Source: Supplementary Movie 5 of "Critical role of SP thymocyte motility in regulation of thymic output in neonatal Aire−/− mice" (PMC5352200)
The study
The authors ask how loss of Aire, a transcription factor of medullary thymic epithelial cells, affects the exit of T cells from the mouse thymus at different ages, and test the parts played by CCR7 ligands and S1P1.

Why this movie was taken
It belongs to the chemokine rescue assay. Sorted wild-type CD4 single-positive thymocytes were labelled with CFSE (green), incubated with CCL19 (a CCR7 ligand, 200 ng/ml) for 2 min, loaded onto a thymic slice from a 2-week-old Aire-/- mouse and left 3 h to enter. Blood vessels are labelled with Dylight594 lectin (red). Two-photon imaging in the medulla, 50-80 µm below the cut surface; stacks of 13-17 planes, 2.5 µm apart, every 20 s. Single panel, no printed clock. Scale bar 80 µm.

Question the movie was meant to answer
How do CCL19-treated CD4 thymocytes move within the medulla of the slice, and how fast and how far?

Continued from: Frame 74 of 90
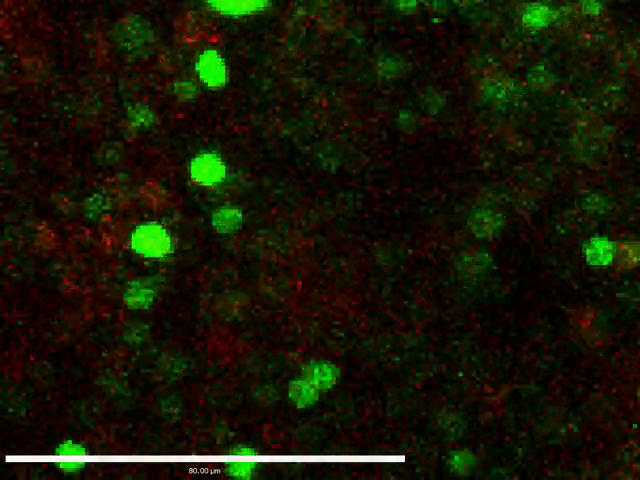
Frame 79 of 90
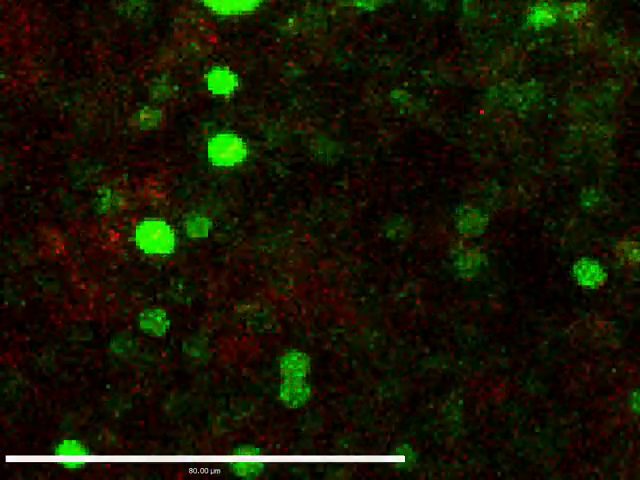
The thymocytes are mostly dissolving old contacts and beginning new ones. The right-hand cell stays beside the dual-signal object for about 60 s, then crawls off nearly 5 µm in 40 s while the object stays put, so that meeting shows no stable capture.

Near the large body, the middle bright thymocyte dips 2 µm, reverses and climbs, mostly in one 4 µm step, ending about 5-6 µm from its start. Its dimmer neighbour, after 40 s of near-rest, covers about 6 µm the other way and ends next to the lower bright cell. That bright cell moves under 1 µm, so slice drift isn't carrying them.

Below it, a dimmer thymocyte makes repeated lateral reversals at roughly 14-22 µm/min if it is one cell, netting only 6-7 µm of a nearly 30 µm path. Near the lower edge, another makes more ground, about 11 µm, before dimming, probably with depth.

The lower pair rocks upright and shifts about 4 µm together, strengthening the case for lasting association without distinguishing adhesion from a shared stromal partner.

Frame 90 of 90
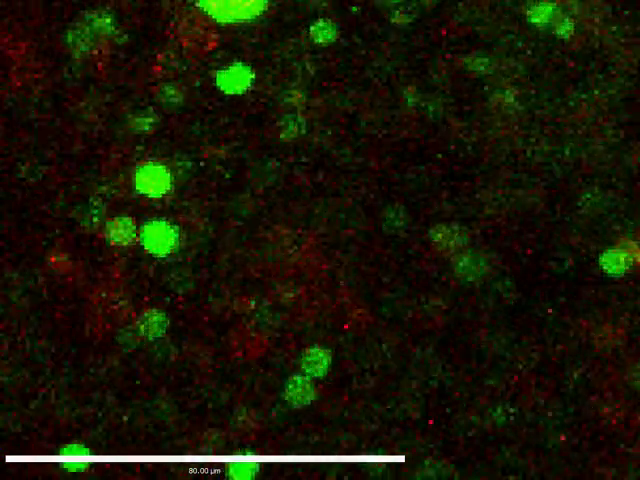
The middle bright thymocyte turns from local searching to its longest directed run. It shuffles about 2–3 µm in 80 s, then curves toward the lower bright cell, netting 16 µm in all with steps near 7–10 µm/min. It slows about 5 µm short of its neighbour, while that cell shifts under 1 µm, so contact didn't stop it. The upper bright cell swings its axis and briefly extends a point, netting only 3 µm: again probing without much travel.

The right-hand thymocyte moves out about 6 µm, loops back and touches the dual-signal object again. That suggests local attraction or confining stroma, not capture. Around the lower bright cell, a dim neighbour reaches its edge and vanishes while dim bodies appear below and then beside it; cells may be slipping past in depth, but identities are unsure.

The lower pair pivots and drifts yet stays together to the end. These cells remain motile, but attributing that to CCL19 still needs the untreated slice.

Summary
Wild-type CD4 thymocytes exposed to CCL19 had entered the slice before imaging and stayed motile for the roughly 30 min filmed. They searched locally, with intermittent directed runs. In other work, CCR7 promotes rapid motility of mature CD4 thymocytes [PMC10325719], and actin fronts with myosin-contracted rears drive crawling. The shape changes here fit that machinery, but neither it nor the stroma was labelled.

One cell ran about 16 µm in the first 100 s, then slowed; it or another burst at 16 µm/min near 4–5 min. Around 8–10 min, cells repeatedly touched and left a large bright body. A central cell curved steadily at 10–12 min and ran 15 µm at 15–17 min. Reversals and loops dominated 17–21 min, and a last 16 µm run came at about 27–30 min. Most contacts dissolved within minutes, but one pair persisted.

The tissue itself drifted about 5 µm one way, nearly all in the first half (about 0.3–0.4 µm/min), then held still. That explains the slow creep of some "fixed" cells, but is far too slow to produce the runs. The large body moved beyond this drift, early and again near 20 min.

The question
The movie answers it for one field. Movement is stop-and-go. With drift removed, 32 tracks lasting at least 10 frames had a median mean speed of 4.4 µm/min (middle half 3.4–6.8), and a tenth of steps exceeded about 10 µm/min. Over 3 min a cell typically netted 4 µm, with a tenth of intervals near 10 µm or more. Directed runs net 10–16 µm in 100–220 s (frames 1–6, 31–36, 47–52, 79–90), and bursts reach 14–20 µm/min. A 30 µm/min step (frames 60–61) may be an identity swap. The right-hand thymocyte nets roughly 30 µm over the movie, if it is one cell, whereas loops gain almost nothing (frames 61–74). These values come from a flattened view, so they miss depth, and outline jitter inflates the slowest speeds.

The same tracking gives a median of 2.0 µm/min in the untreated 2-week Aire-/- movie, 3.3 in the untreated Aire+/+ movie, and 2.3 in the other CCL19 movie, probably Aire+/+. Cells here are therefore the fastest of the four fields, which fits CCL19 raising motility in Aire-deficient stroma. With one field each, an assumed common frame interval and no gain in the other CCL19 movie, this is suggestive only. File order supports an Aire-/- slice here. Weak lectin signal leaves exit unassessed.

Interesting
1. Two thymocytes stay together from about frame 10 to 90 (27 min). Their centres sit a median of 6 µm apart and no more than about 7.5 µm, while they pivot and their midpoint wanders back and forth. They could adhere to each other or share a dendritic or epithelial partner. I am confident they stay close, unsure why. Label CD11c+ and epithelial cells, track in 3D, and block LFA-1/ICAM-1.

2. A thymocyte leaves the dual-signal object and returns to touch it (frames 74–90), and others revisited the large body (frames 25–36). The large body and a body that leaves at the opposite edge also carry lectin-channel signal, so all three may be phagocytes, although bleed-through is possible. Local attraction, antigen sampling or confining stroma could explain the returns. Confidence is moderate for the returns, low for attraction. Identify the objects with macrophage and dendritic markers, image calcium in the thymocytes, and compare return rates with simulated confined walks.

3. Thymocytes often reshape without travelling, and one appears to reverse polarity without touching a labelled cell (frames 52–56). Competing actin fronts could set search efficiency. Confidence is moderate, since overlapping cells can mimic shape change. Image LifeAct-expressing thymocytes at higher speed, with and without CCL19 or Rac inhibition.

